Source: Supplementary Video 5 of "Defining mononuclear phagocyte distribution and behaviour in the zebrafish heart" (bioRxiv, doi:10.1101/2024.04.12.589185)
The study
The authors use transgenic zebrafish lines to tell apart mononuclear phagocytes (monocytes, macrophages, dendritic cells) in the heart, and examine where they are, how they behave and how they respond to injury.

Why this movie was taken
To watch labelled immune cells live in intact heart tissue. An uninjured adult Tg(mpeg1.1:mCherry); TgBAC(csf1ra:GFP) heart was excised, mounted in agarose, kept in culture medium at 28 °C and imaged at the ventricle surface by spinning disk confocal. csf1ra:GFP is cyan and mpeg1.1:mCherry is magenta; cells with both look white to lilac. Both are macrophage markers; the authors' earlier work identified cells with mpeg1.1 alone as lymphocytes. Frames are maximum projections of z-stacks, stated as every 2.5 min for 100 min. The caption mentions separate-channel and merged images; the first and last frames supplied show one merged view. No clock is printed, and the file's 48 frames do not exactly match the stated timing. Scale bar 20 µm.

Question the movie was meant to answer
What do the cells carrying each marker combination do over time in the intact heart, and does their behaviour differ between combinations?

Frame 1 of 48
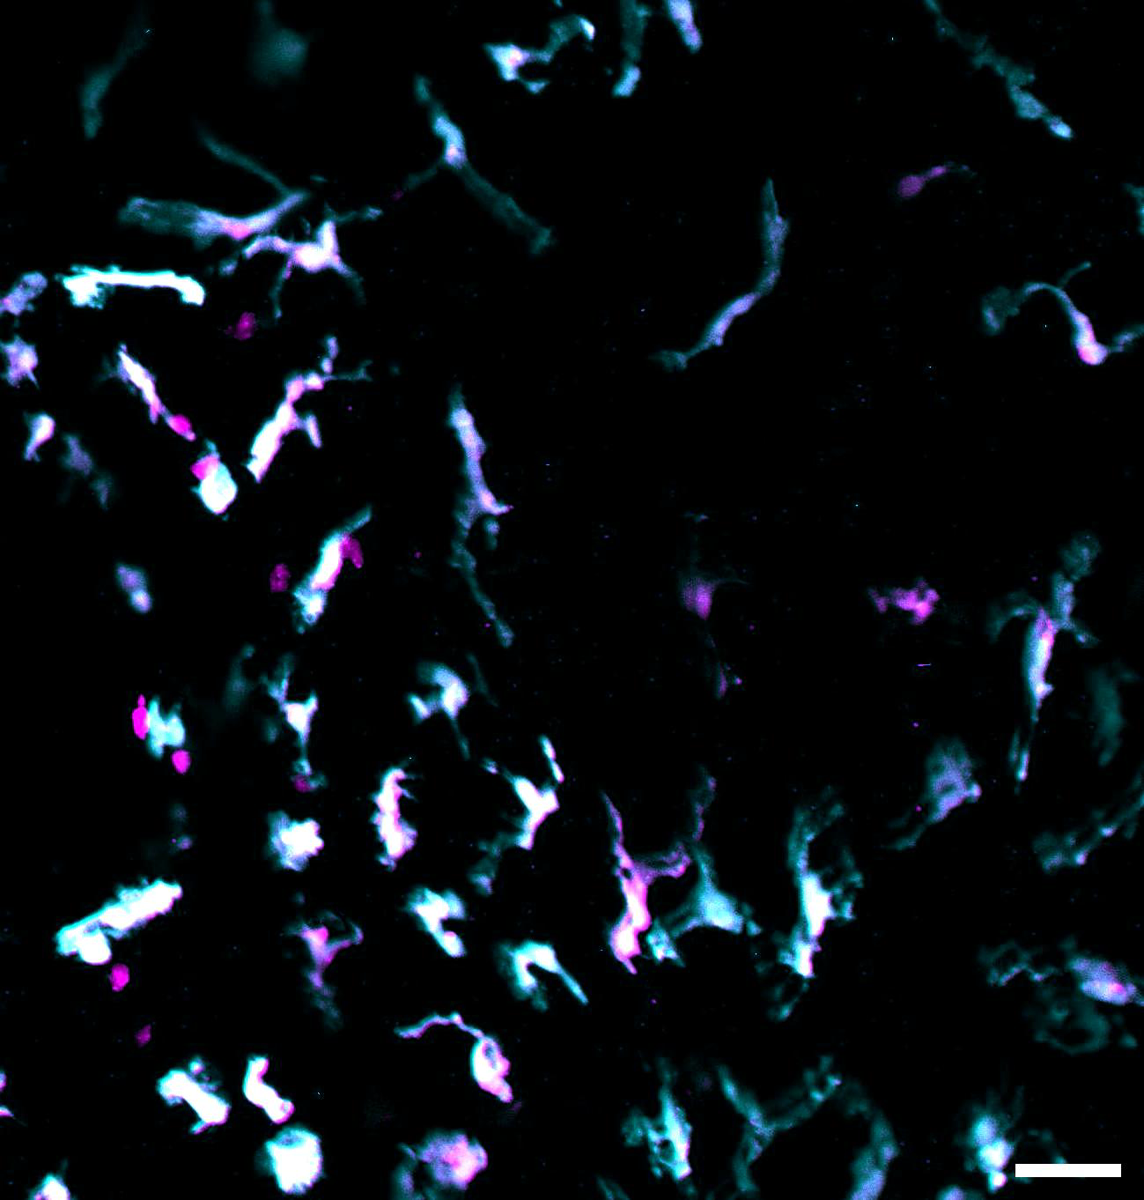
The ventricle wall of an adult zebrafish heart houses a standing population of mononuclear phagocytes, here filmed in an uninjured heart kept alive in culture. In other work, cardiac macrophages clear debris, survey the tissue and help direct regeneration. Csf1ra is the receptor for survival and growth signals of the macrophage lineage, while mpeg1.1 reporters also mark other cells, including B lymphocytes (PMC12698085), so the pair separates cells that mpeg1.1 alone would lump together.

Most cells carry both reporters and look like resident macrophages: elongated or branched bodies, often 20–30 µm long, sending processes into the surrounding tissue. A few are compact and rounded, perhaps retracted, migrating or seen end-on. A few thin, stretched cells show csf1ra:GFP with almost no mCherry, so some may be csf1ra-only. Scattered among the macrophages, mainly on one side of the field, are small, compact mpeg1.1-only cells about 4–5 µm across, fitting the lymphocytes described earlier. Several touch double-positive cells, although in a projection they could lie at different depths. On the other side, two larger mCherry-rich cells with weak GFP have irregular outlines, one with long thin processes. They fit lymphocytes less well and could be mCherry-rich macrophages or dendritic-like cells, which in zebrafish brain are ramified and express mpeg1.1 without csf1ra (PMC12698085).

A single frame cannot show motility. The film will test whether the branched macrophages stay put and probe with their processes while the small mpeg1.1-only cells travel between them.

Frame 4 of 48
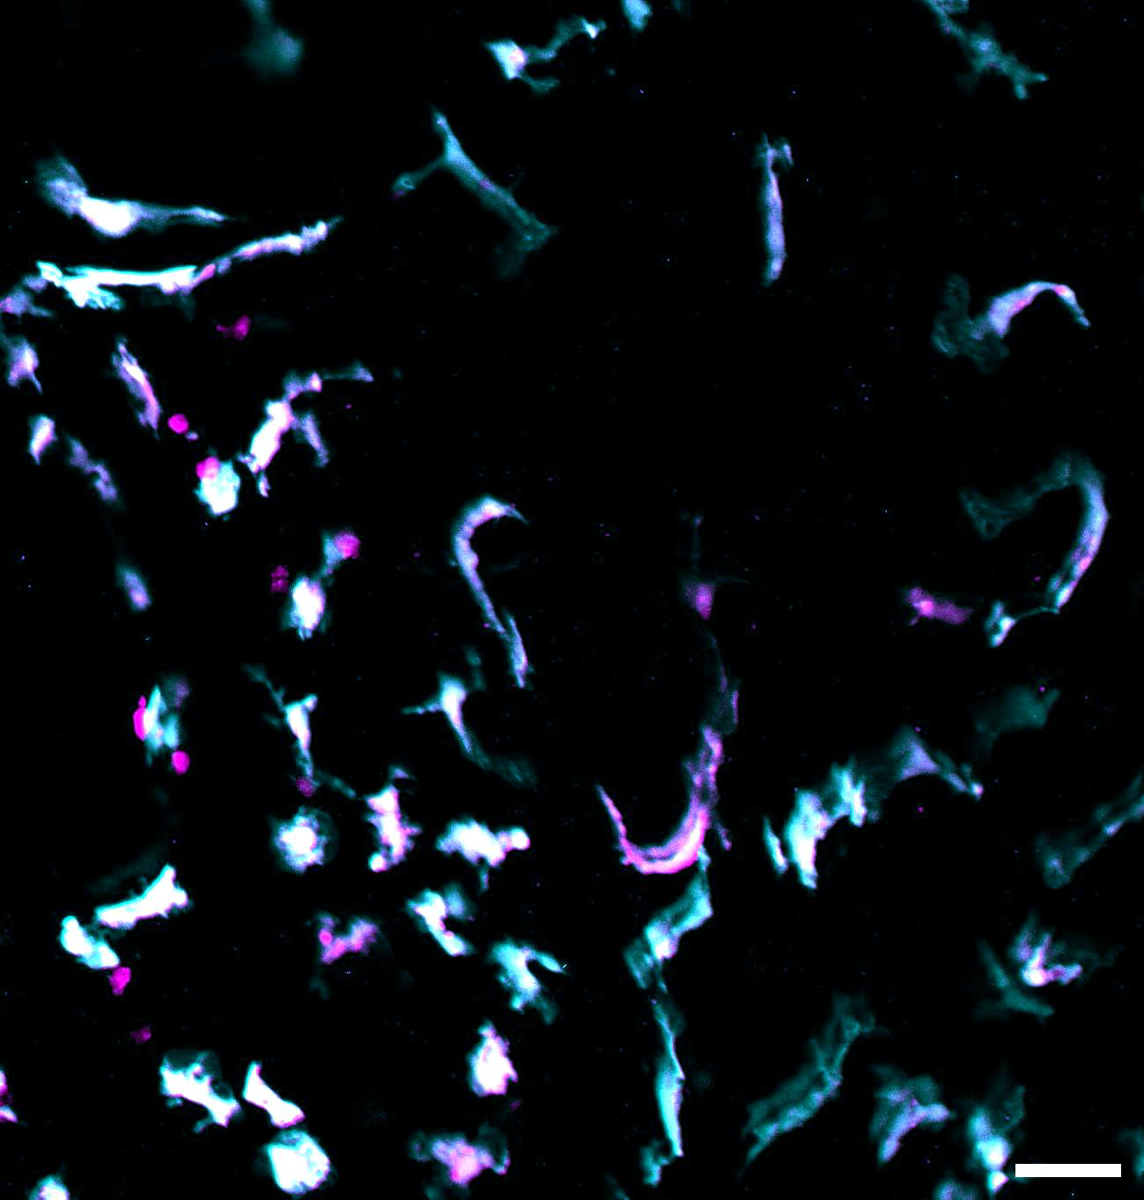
The macrophages are already remodelling, mostly by changing shape and sliding over short distances. Near the middle of the field, a forked double-positive cell draws in its lower stub while its body thickens along the two arms, leaving a smooth crescent. Its neighbour, which carries csf1ra:GFP with almost no mCherry, stretches from a triangle toward another elongated cell, so csf1ra-only cells are probably present and active too. Elsewhere, a star-shaped cell loses side branches and becomes a spindle, and a rounded cell reels in a long process. Probably actin drives these extensions and actomyosin contraction the retractions; the curved paths may follow unlabelled muscle or vessels.

Activity differs by region: cells on the side where the small mpeg1.1-only cells sit, many of them compact, keep about 85% of their footprint from frame to frame, against about 70% on the opposite side. The stable positions of the quiet cells also rule out tissue drift.

My first expectation looks wrong so far: most small mpeg1.1-only cells stay in place, several still beside the same macrophages. One slender mpeg1.1-dominant cell fades from view, perhaps by leaving the imaged depth.

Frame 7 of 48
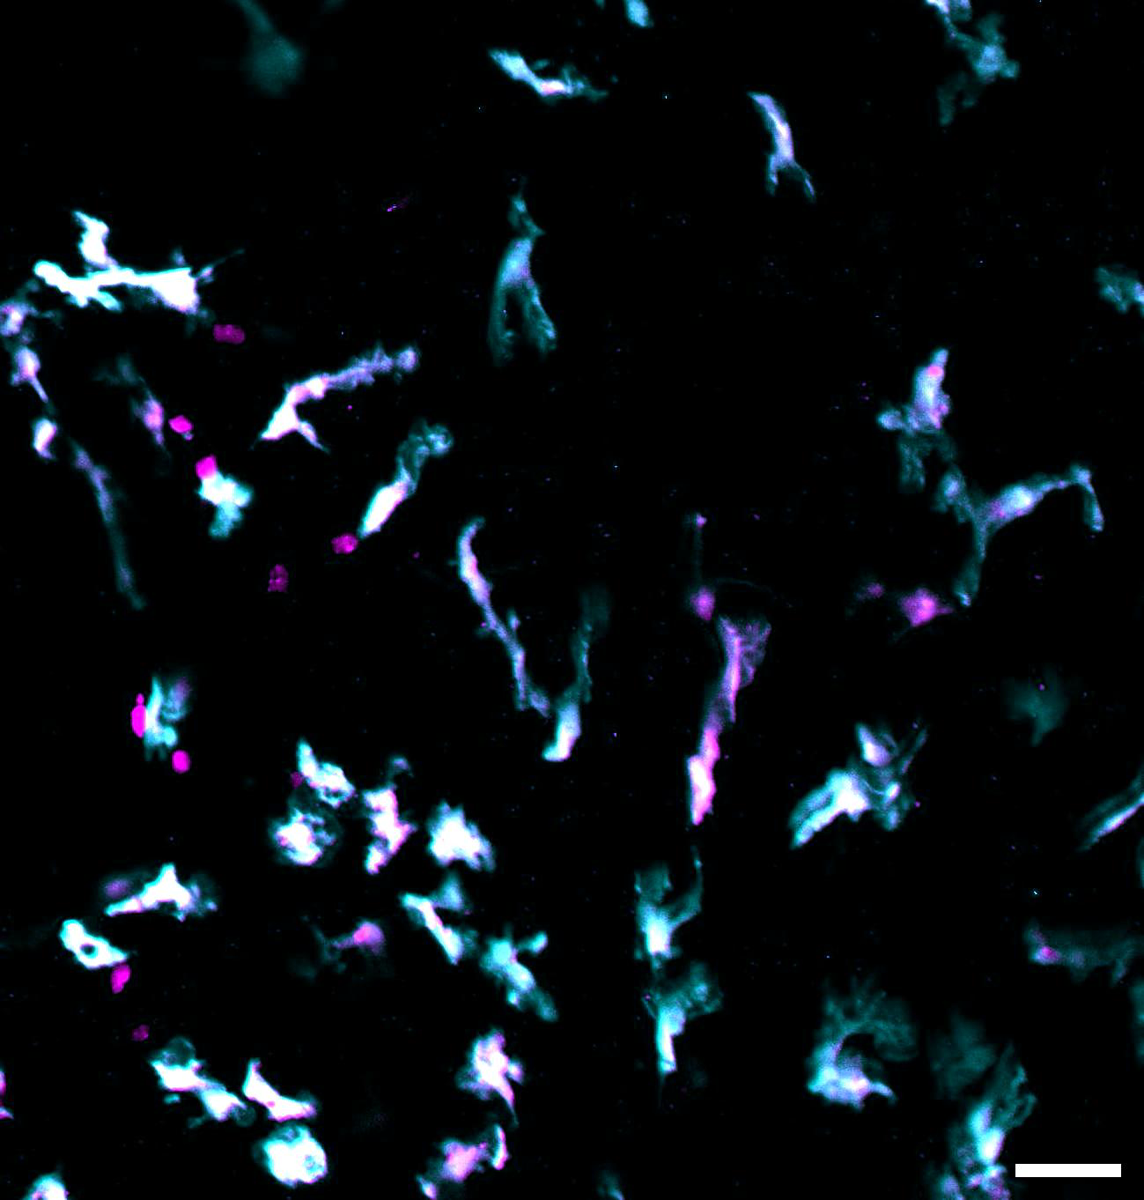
Several elongated double-positive macrophages are now truly crawling, not just reshaping. Each pushes out a broad, thin sheet, probably an actin-rich lamellipodium, and the thick body follows. The mCherry-rich crescent cell near the centre withdraws one arm, fans out at the opposite end and straightens. A neighbouring T-shaped cell sends its sheet sideways, then turns it sharply while its body advances about 20 µm, roughly 3 µm/min if the stated interval holds. My "short distances" was therefore too modest for these cells. They head in different directions, which suggests patrolling rather than recruitment to one source.

The leading sheets look dominated by csf1ra:GFP even when the body carries both reporters, so some apparent marker imbalance may reflect thin cytoplasm with faint mCherry.

One macrophage slides past a small mpeg1.1-only cell and leaves it behind almost unmoved. That apparent contact was brief and ended because the macrophage moved. Other small cells and many compact double-positive cells keep their places.

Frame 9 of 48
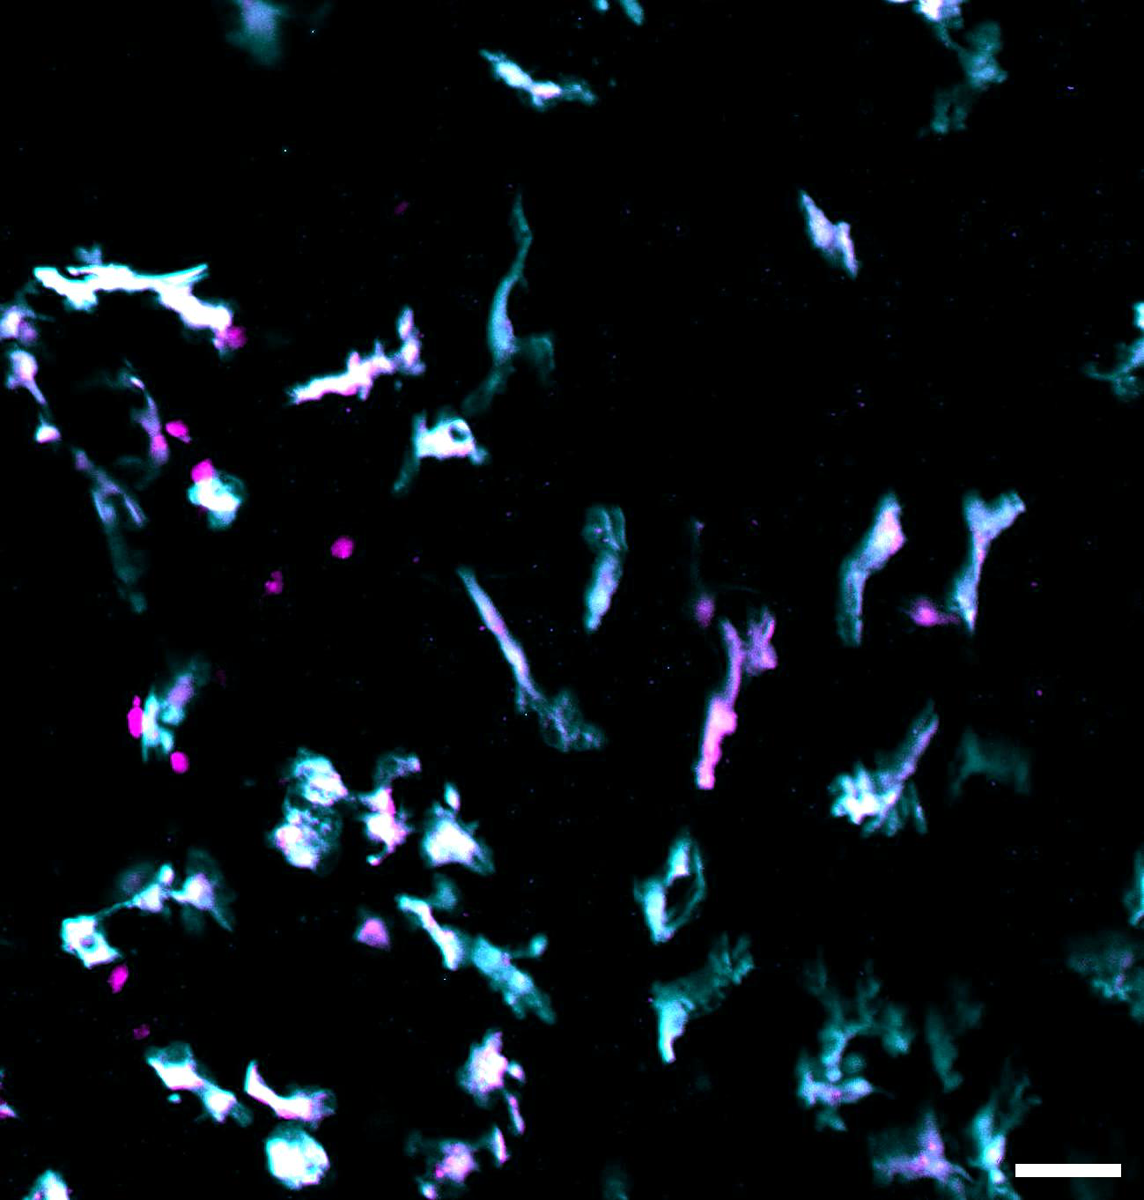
The double-positive macrophages are crawling past and away from one another, breaking contacts as they go. Near the centre, two that met at one end separate: one travels about 25 µm behind a broad leading sheet, near 5 µm/min if the stated interval holds, while the other spreads a ruffled sheet toward the space its neighbour left. Probably Rac-driven actin builds these sheets while myosin pulls in the rear.

Two macrophages close into rings. In one, two separate prongs join around a gap roughly 8 by 14 µm, large for an ordinary macropinosome, so it may be wrapping an unlabelled cell or fibre; nothing shows engulfment.

The bright macrophage at the field's edge extends an arm onto an almost stationary mpeg1.1-only cell, so macrophage movement now makes an apparent contact as well as ending one.

The mCherry-rich macrophage's advancing fan keeps clear mCherry, so thin cytoplasm cannot explain all the marker imbalance I noted earlier; expression probably differs too.

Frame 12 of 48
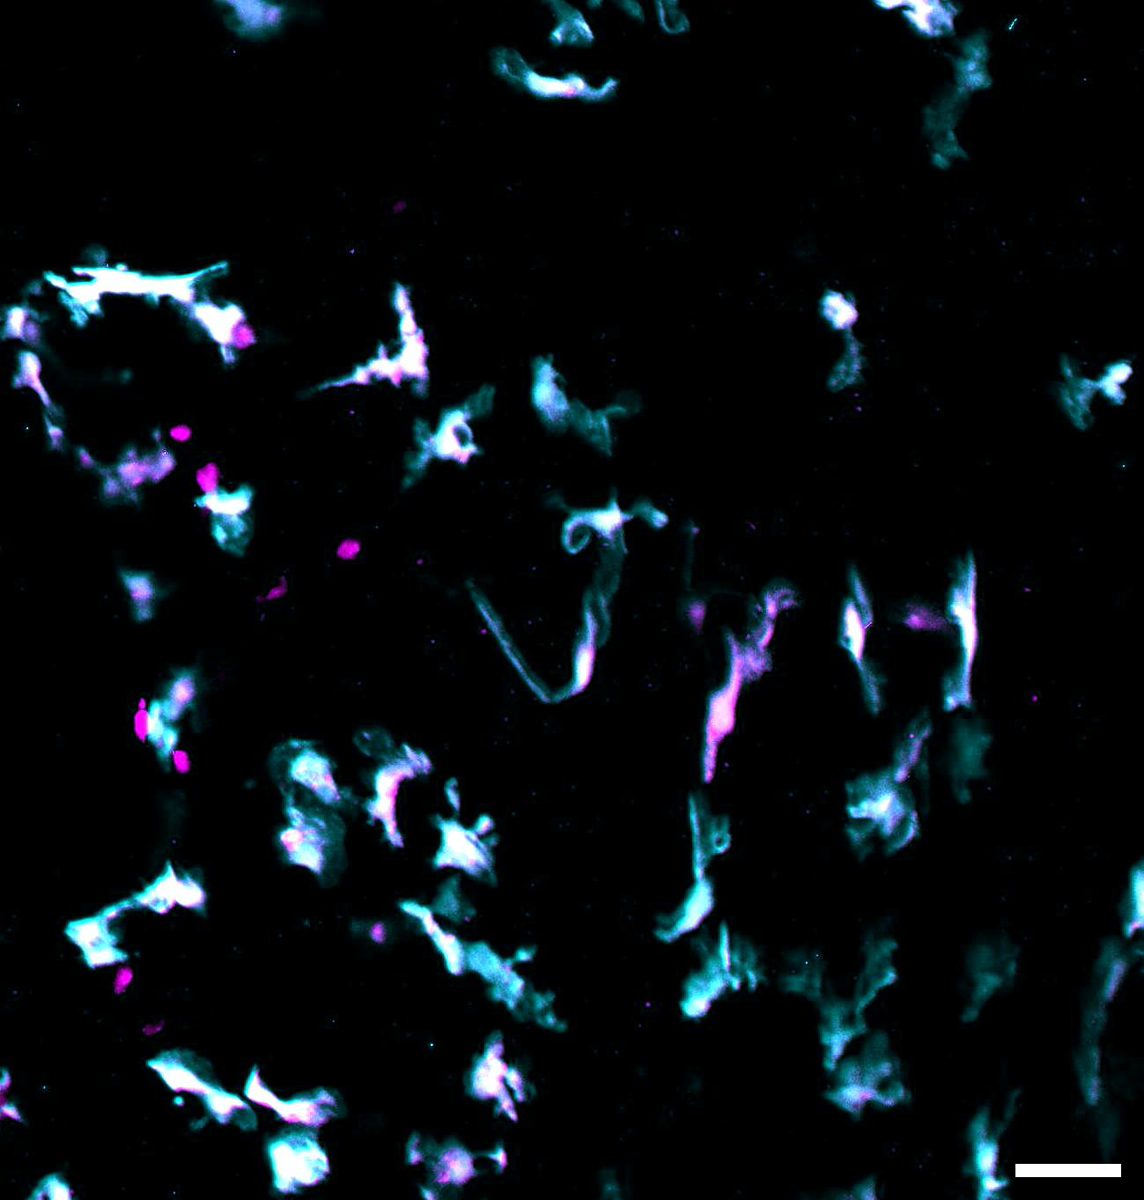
The double-positive macrophages steer by their leading sheets, with the bodies following. Near the centre, the cell that had begun ruffling turns a hairpin corner: its sheet sweeps round and advances about 20 µm in one frame (near 8 µm/min at the stated interval), the thick body rounds the bend, and a thin tail some 25 µm long still marks the old path. Probably front actin assembly outpaces rear detachment.

That sheet enters ground its neighbour has just left and reaches it again, so broken contacts can re-form. The neighbour shortens, then spreads two arms at right angles to its former axis. Two other macrophages contract and re-extend sheets, one moving about 15 µm.

The large ring opens into a hooked, stretched cell with no obvious engulfed body, favouring temporary wrapping or passage around an obstacle. The smaller ring persists.

Most mpeg1.1-only cells hold position, with only slight shape changes, so the contrast in motility continues.

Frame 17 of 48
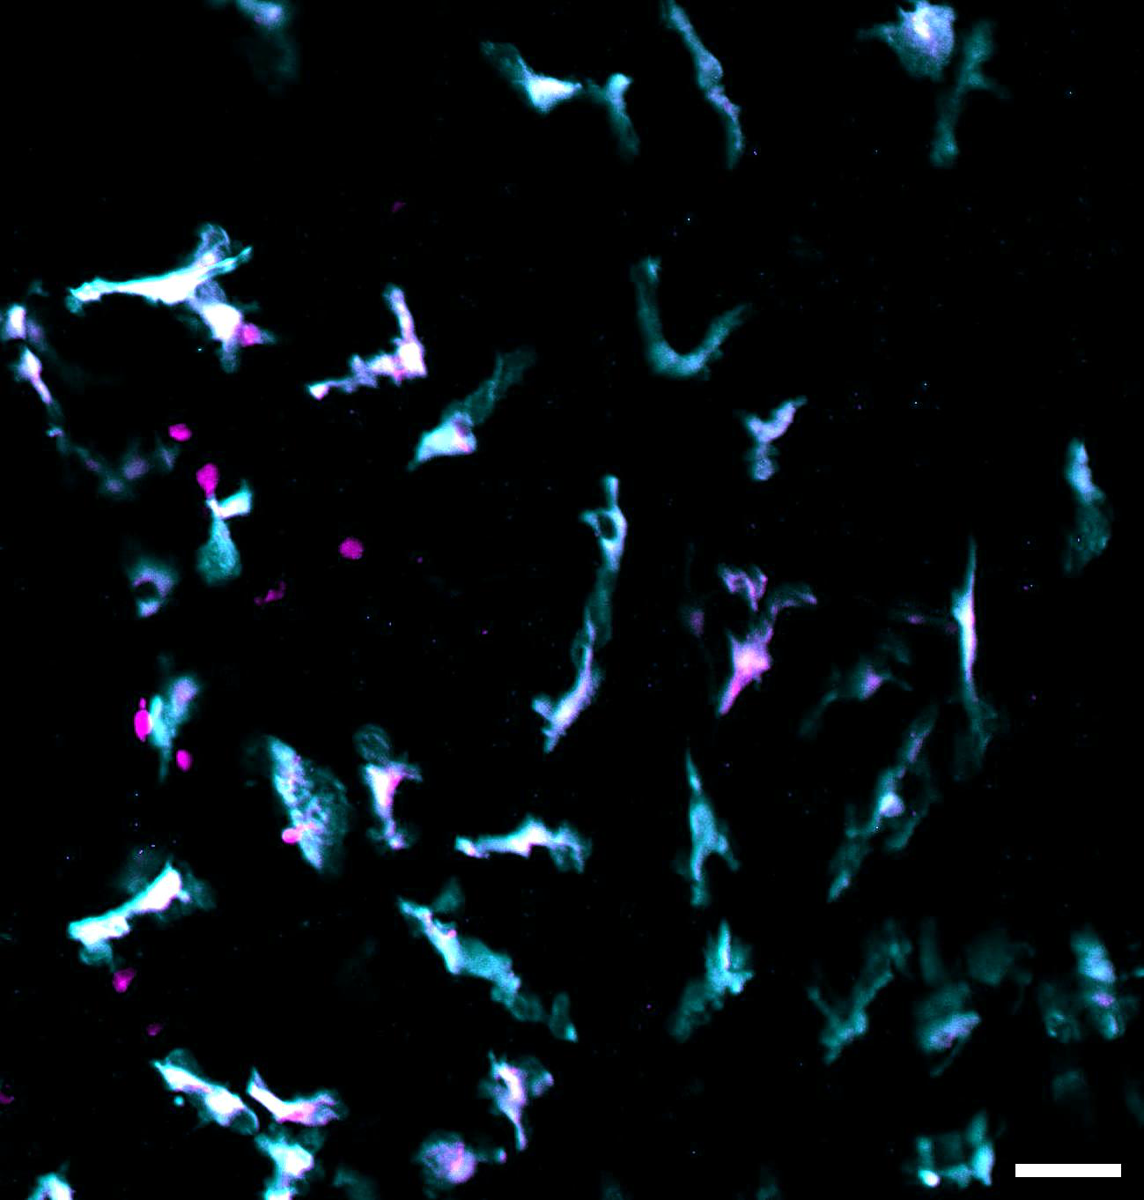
The double-positive macrophages reverse direction by abandoning one front and building another, so they probe locally as well as patrol. The hairpin cell does not complete the turn I described: a small sheet emerges at its bend, both arms shorten, and its body gathers there. Probably polarity switches to the new protrusion while actomyosin pulls in the old front and tail. This breaks contact with its neighbour, which then swings a long sheet down and appears to touch it again.

The macrophage that earlier slid off a small mpeg1.1-only cell now makes a round trip along much the same axis. It extends back to that isolated cell, appears to touch it for about two frames, then withdraws its tip about 20 µm within one frame and spreads the opposite way. The small cell stays put, as if briefly sampled, though contact in a projection is unproven.

Another macrophage relocates about 27 µm, and the mCherry-rich cell's front splits into curled branches as its rear shortens. The hairpin cell's neighbour carries a persistent loop through its reshaping, possibly around a vacuole or an unlabelled object. Most mpeg1.1-only cells remain anchored.

